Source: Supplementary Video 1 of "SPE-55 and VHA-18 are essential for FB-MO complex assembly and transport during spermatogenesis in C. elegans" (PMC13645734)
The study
The authors examine how nematode sperm form and become activated, comparing controls with worms mutant for genes including spe-55, a sperm-enriched casein-like kinase gene.

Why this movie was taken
It is the control for the same kind of recording in spe-55 mutants. The animal is a swm-1;him-5 male: swm-1 males lack a signal that inhibits activation, so their sperm can activate early, inside the male; him-5 supplies enough males. The region of interest is the seminal vesicle. Green is GFP::NKB-2, a Na+/K+ ATPase beta subunit found on the plasma membrane of spermatocytes and spermatids; in earlier work it moved into fused membranous organelles during activation, so its distribution serves as a readout of activation state. Grey appears to be transmitted light. Single panel; the methods describe males anaesthetised with levamisole on agarose and imaged by confocal microscopy. The printed clock runs 00:00 to 15:50, presumably min:s. About 28 of the 200 frames are distinct. Scale bar 10 µm.

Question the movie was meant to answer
How is GFP::NKB-2 distributed on sperm inside the control male, and what do the sperm do over time?

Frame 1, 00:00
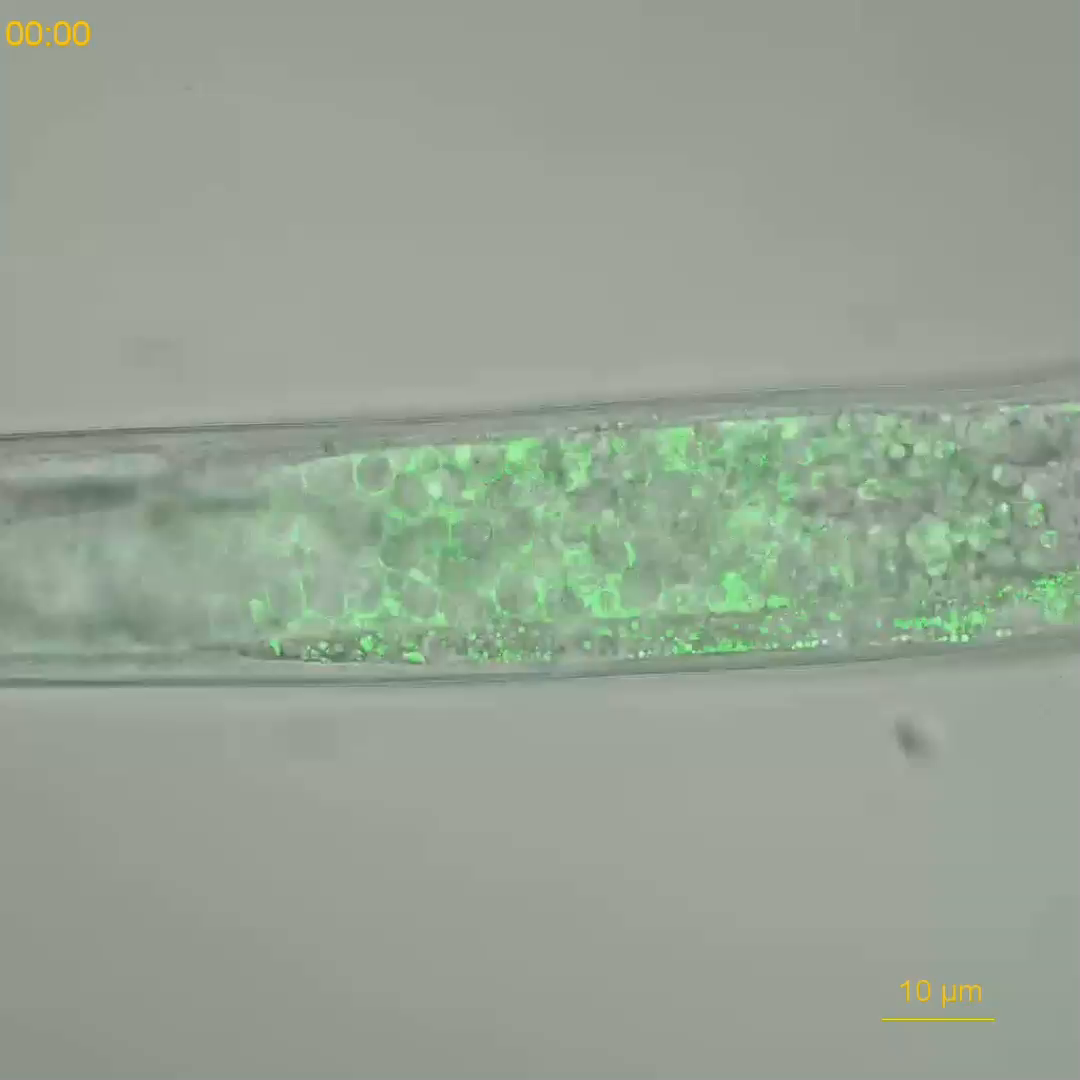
The male gonad works as a production line, and this view runs from developing germ cells toward the seminal vesicle, where spermatids, the small round products of meiosis, normally wait until ejaculation. Spermatids have largely shut down transcription and translation, so they activate by rearranging what they already carry: membranous organelles fuse with the plasma membrane, and major sperm protein assembles to drive a crawling pseudopod. Normally the secreted protease inhibitor SWM-1 restrains proteases such as TRY-5 until mating, and without it sperm activate inside the male (PMC3219595). GFP::NKB-2 probes that switch, since the pump moves from the spermatid plasma membrane to the fusion pores during activation (PMC10136096).

Several large cells near one end, about 3–4 µm across by the printed bar, carry NKB-2 as a thin rim around a dark interior. They are roughly twice as wide as the small NKB-2-bearing bodies toward the other end, so they are probably spermatocytes, and their rims say little about activation. The smaller bodies are the likelier sperm. Brighter arcs and patches could be NKB-2 at fused organelles, but touching or face-on membranes would look similar. I cannot identify pseudopods, and one frame cannot show crawling. The bright granules beside the gonad are probably autofluorescent gut granules.

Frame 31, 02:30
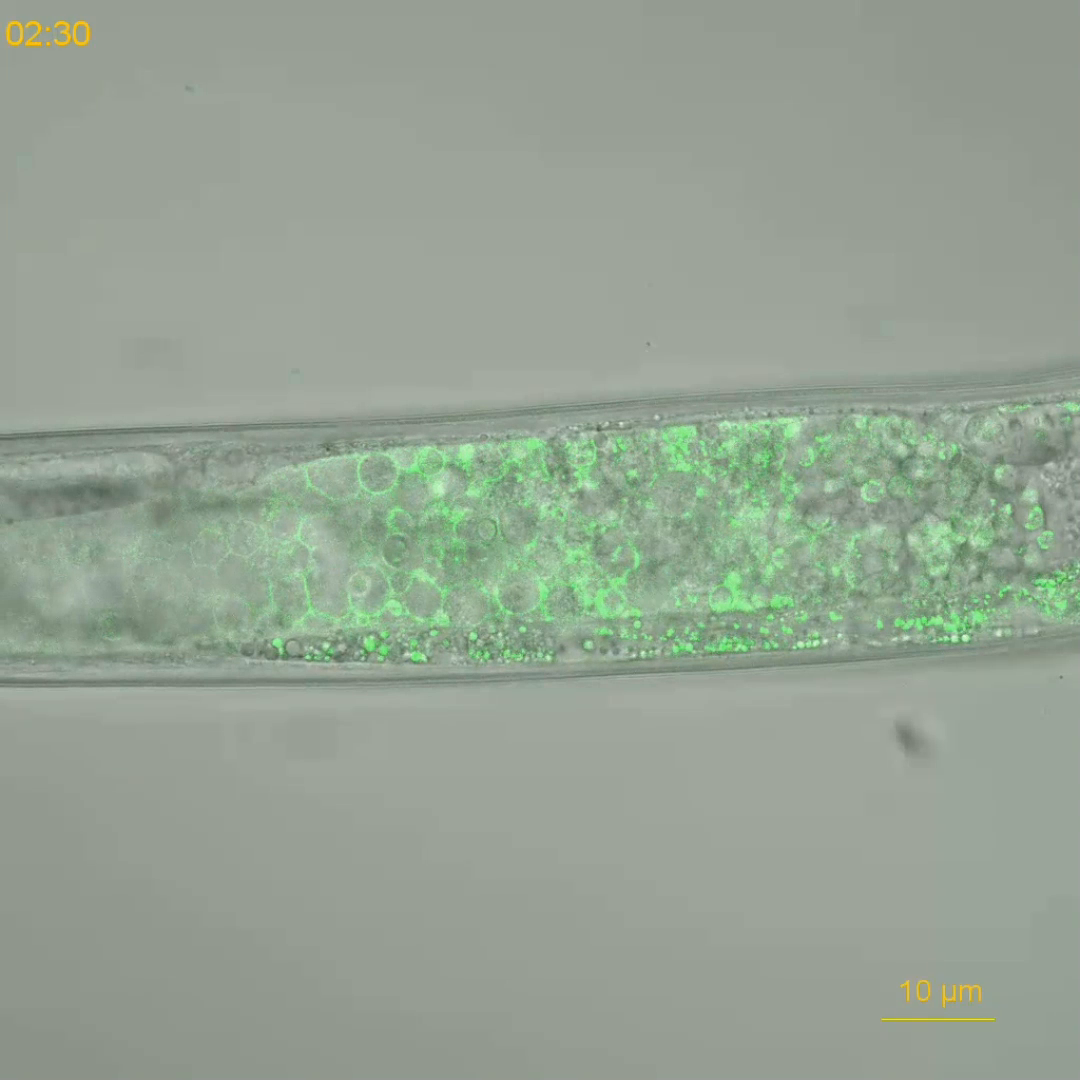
The large, spermatocyte-like cells hold their places over these two and a half minutes, keeping their neighbours and thin NKB-2 rims, as expected of developing cells that are not motile. Beyond them, faint NKB-2 outlines form a honeycomb of closely apposed cells, probably earlier germ cells.

The small, probable sperm lie at the opposite end. One carries a C-shaped NKB-2 rim with a gap on one side and stays put, and two others with broken rims rest against globule-filled tissue, probably the valve or vas deferens. A C-shape is what fused membranous organelles confined to the cell body would give, but an oblique optical section could also open a ring. One faint body near the C-shaped cell creeps toward it by somewhat less than a micrometre by the printed bar, while the others hardly shift.

Freely crawling sperm average about 8.6 µm per minute in the uterus (PMC3561059), so the cells that can be recognised throughout are not migrating. Because the picture refreshes only about every 50 seconds, a fast cell would simply appear or vanish. The finer texture reflects improving image clarity, so the small puncta are not evidence of new fusion.

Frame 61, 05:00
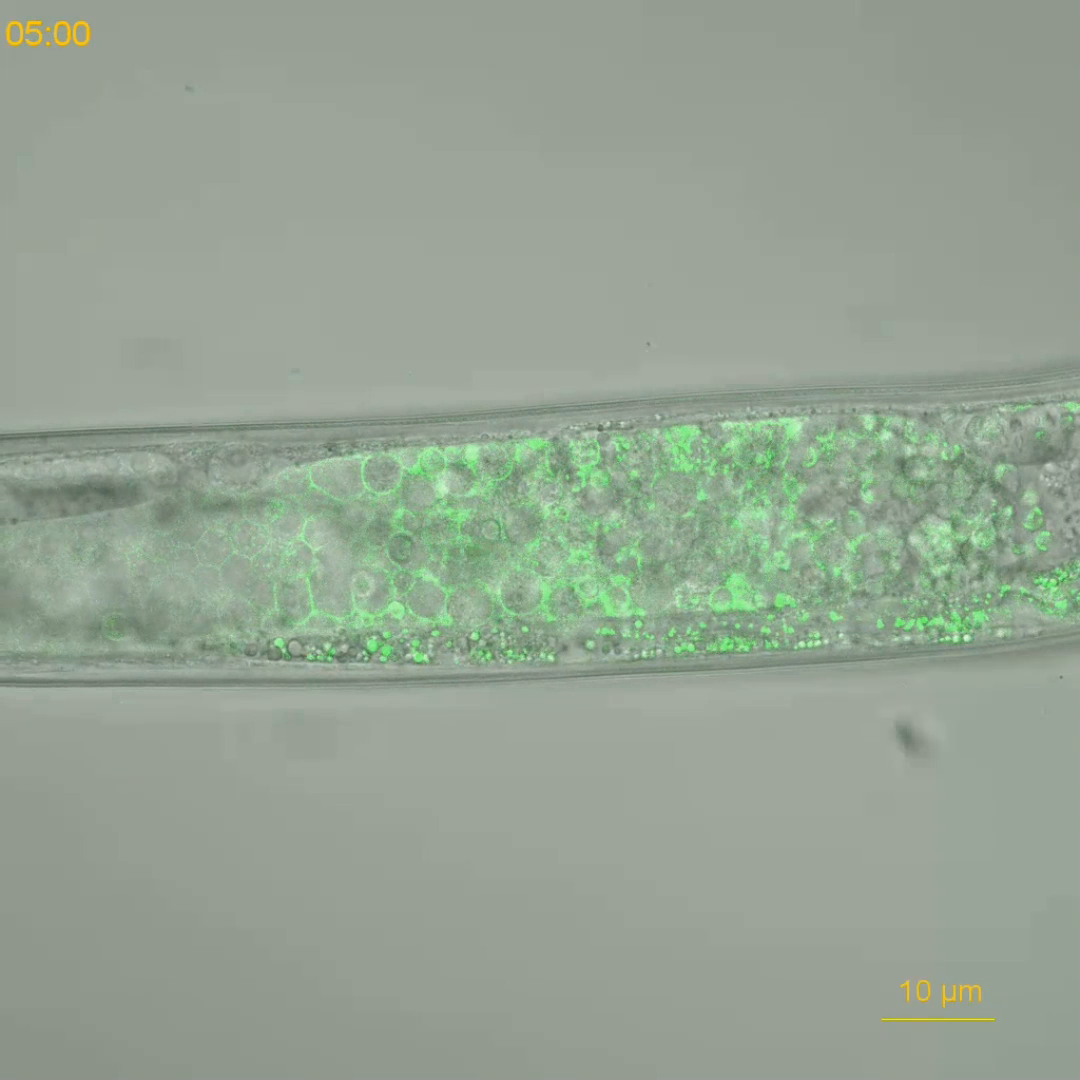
The small, probable sperm start to change toward the end of this interval, while the spermatocyte-like cells keep their rims and order. In the vesicle, the C-shaped cell holds its pattern to 03:20, then loses one side by 04:10 and is reduced to a thin crescent by 05:00; beside it a smooth oval body with a faint NKB-2 cap comes into view. A turning or departing sperm and an arriving neighbour would look like this, as would cells leaving and entering the focal plane.

Deeper in the mass, a horseshoe-shaped NKB-2 arc about 2 µm across stays intact to 04:10 and becomes shorter and patchier by 05:00. The bright patches along the gonad edges mostly persist, so if they are fused membranous organelles, much of the fusion preceded filming.

The large cells shift together by about 0.3 µm by the printed bar. The adjacent body wall moves by the same amount and the gut granules by nearly as much, so this is slight movement of the whole anaesthetised animal, not crawling.

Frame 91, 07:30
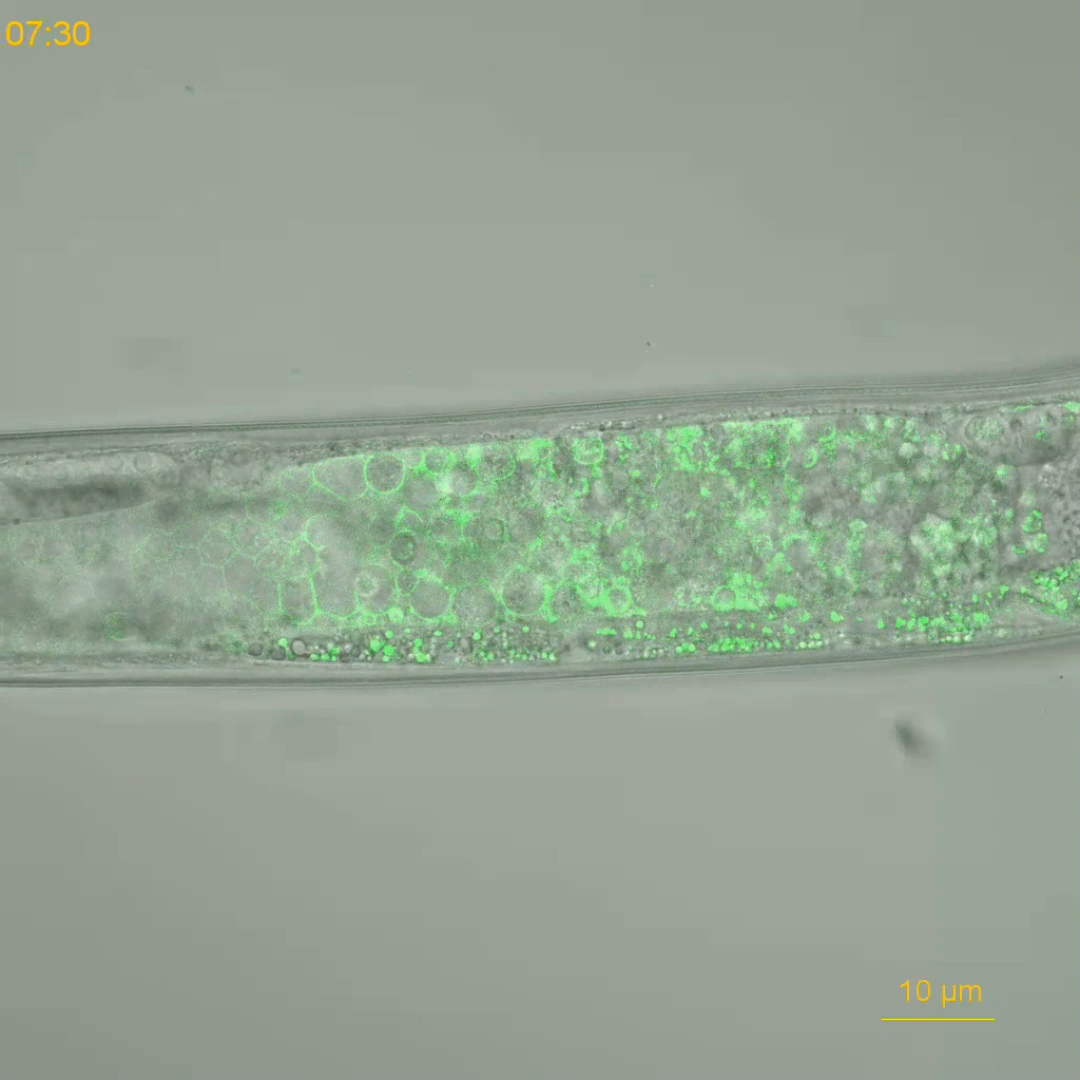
The small, probable sperm rearrange while the larger spermatocyte-like cells stay in place. In the vesicle, the C-shaped cell has gone from its place by 05:50, and the oval body nearby now carries a compact NKB-2 cap, strongest at 06:40 and weaker by 07:30. Against the globule-filled valve end, a small cell opens its ring into a C, while the elongated ring next to it barely changes. Activated sperm turning or pushing past one another, with NKB-2 gathered at fused membranous organelles, would give these patterns. Adjacent cells differing at the same time argues against a simple focus shift there, although a single cell can still tilt through the optical section. I see no definite pseudopod.

Deeper in the mass, the horseshoe-shaped NKB-2 arc shrinks and breaks up, becoming a granular ring about 2 µm across by 07:30. The change takes minutes and involves one cell. NKB-2 gathering into puncta is possible, but a cell sinking slowly through focus would also turn a wide rim into a smaller one.

The large rimmed cells do none of this, as expected if they are still upstream of sperm formation.

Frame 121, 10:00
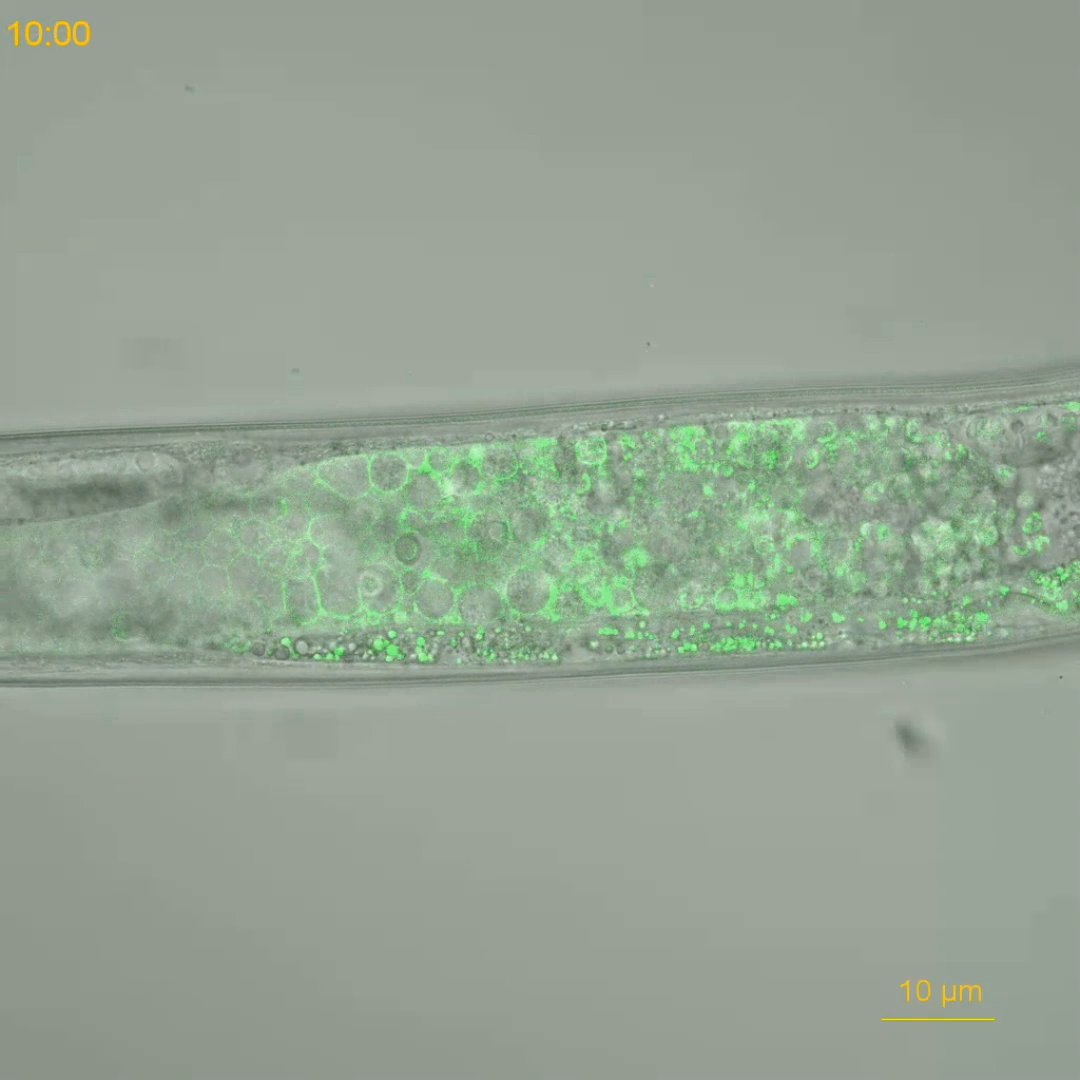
The small NKB-2-bearing cells keep rearranging locally, while the probable spermatocytes hold their order and drift with the body wall by about 0.3 µm. In the vesicle, the capped body seen at 07:30 stretches into a column with its neighbours and dims, and a second compact NKB-2 patch appears beside it by 09:10. A rounded cell outlined by broken patches becomes clearer from 08:20, near where the C-shaped cell had been. Against the valve end, one small cell's C-shape gives way to an irregular patch while the elongated ring beside it hardly changes. Activated sperm jostling and turning fits these single-cell changes. The 50-second refresh would break up any longer path, and slow movement through focus could expose some outlines.

Deeper in the mass, the granular ring left by the former horseshoe fills in by about 09:10 and is a solid patch at 10:00. Over about six minutes this one cell has gone from an open arc to a compact patch. NKB-2 gathering at fused membranous organelles could do this, but so could an optical section sliding from the cell's middle to its cap, which would give the same order of shapes. I would not call it activation.

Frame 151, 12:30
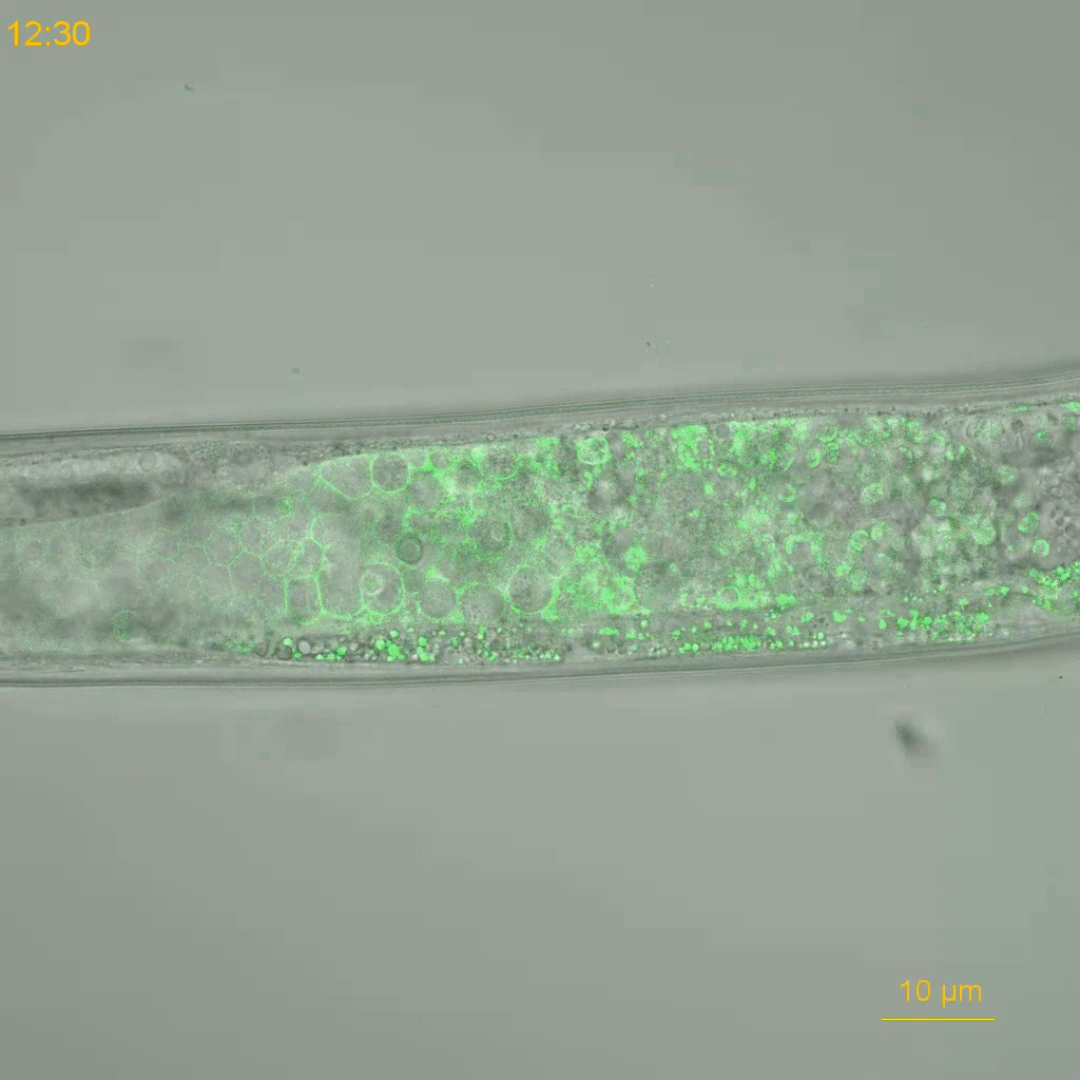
The small NKB-2-bearing cells continue to rearrange, and some now appear between one view and the next. Two compact rounded cells become distinct side by side in the vesicle by 11:40 and remain at 12:30. At 12:30 two further cells with C-shaped NKB-2 rims stand out where neither was clear at 11:40. Sperm moving several micrometres per minute would arrive like this in a picture refreshed every 50 seconds, but so would cells rising into the focal plane. Against the valve end, the irregular patch reorganises by 10:50 into a clear horseshoe, its gap now facing a different way from at 05:50, while its elongated neighbour keeps its form. That fits a sperm turning on the spot.

Uneven NKB-2 on these cells fits membranous organelles already fused, but no cell can be followed from a smooth rim to a cap, and none shows a clear pseudopod. Upstream, the spermatocytes keep their rims and order, and the filled patch deeper in the mass persists.

By the printed bar these cells are only 1.5–2 µm across, whereas C. elegans spermatids are about 5 µm (PMC3096603), and the body is unusually narrow. The bar is probably miscalibrated, so my sizes and displacements are likely too small.

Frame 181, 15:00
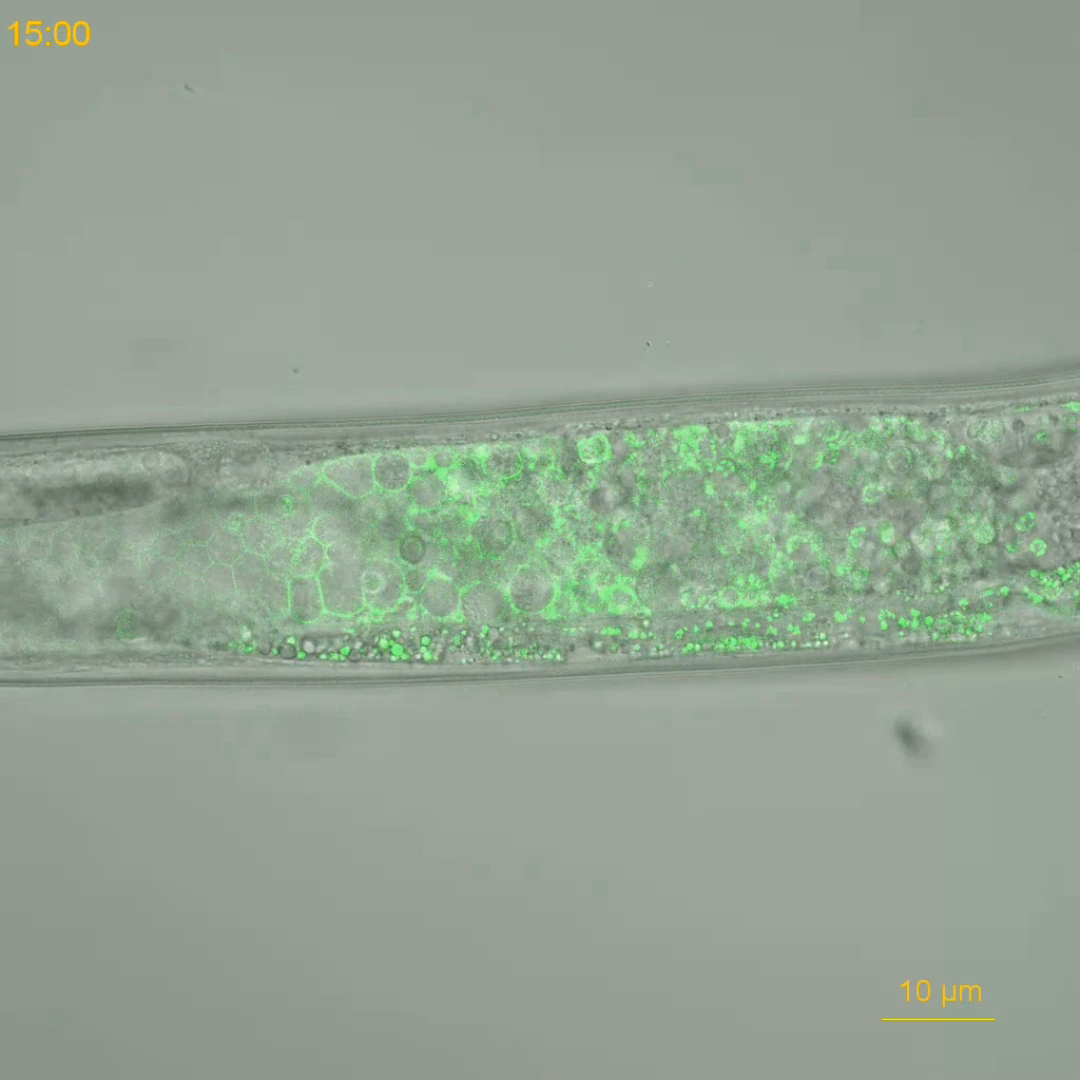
The small, probable sperm keep rearranging in the vesicle, some cells quickly and others hardly at all, while the spermatocyte-like cells upstream keep their neighbours and NKB-2 rims. The two C-shaped cells seen at 12:30 do not last: one has lost its shape by 13:20 and the other is reduced to a patch there and nearly gone by 14:10. Over the same minutes an arch of curved NKB-2 crescents nearby stays recognisable. Against the valve end, the horseshoe closes into a beaded ring by about 14:10 as its neighbour merely tilts. Brief visits beside steady cells fit individual sperm moving or turning better than a shift of the whole gonad. Motility remains unproven, because the 50-second refresh hides any path, no pseudopod is clear, and single cells may also tilt through focus.

Near the gut-side edge of the mass, a ring of NKB-2 that has been in view since the early frames keeps its place, and a bright patch strengthens against it by 14:10. Its persistence argues against a newly activated cell; membranes pressed together there are more likely. Uneven NKB-2 on many small cells remains compatible with membranous organelles already fused.

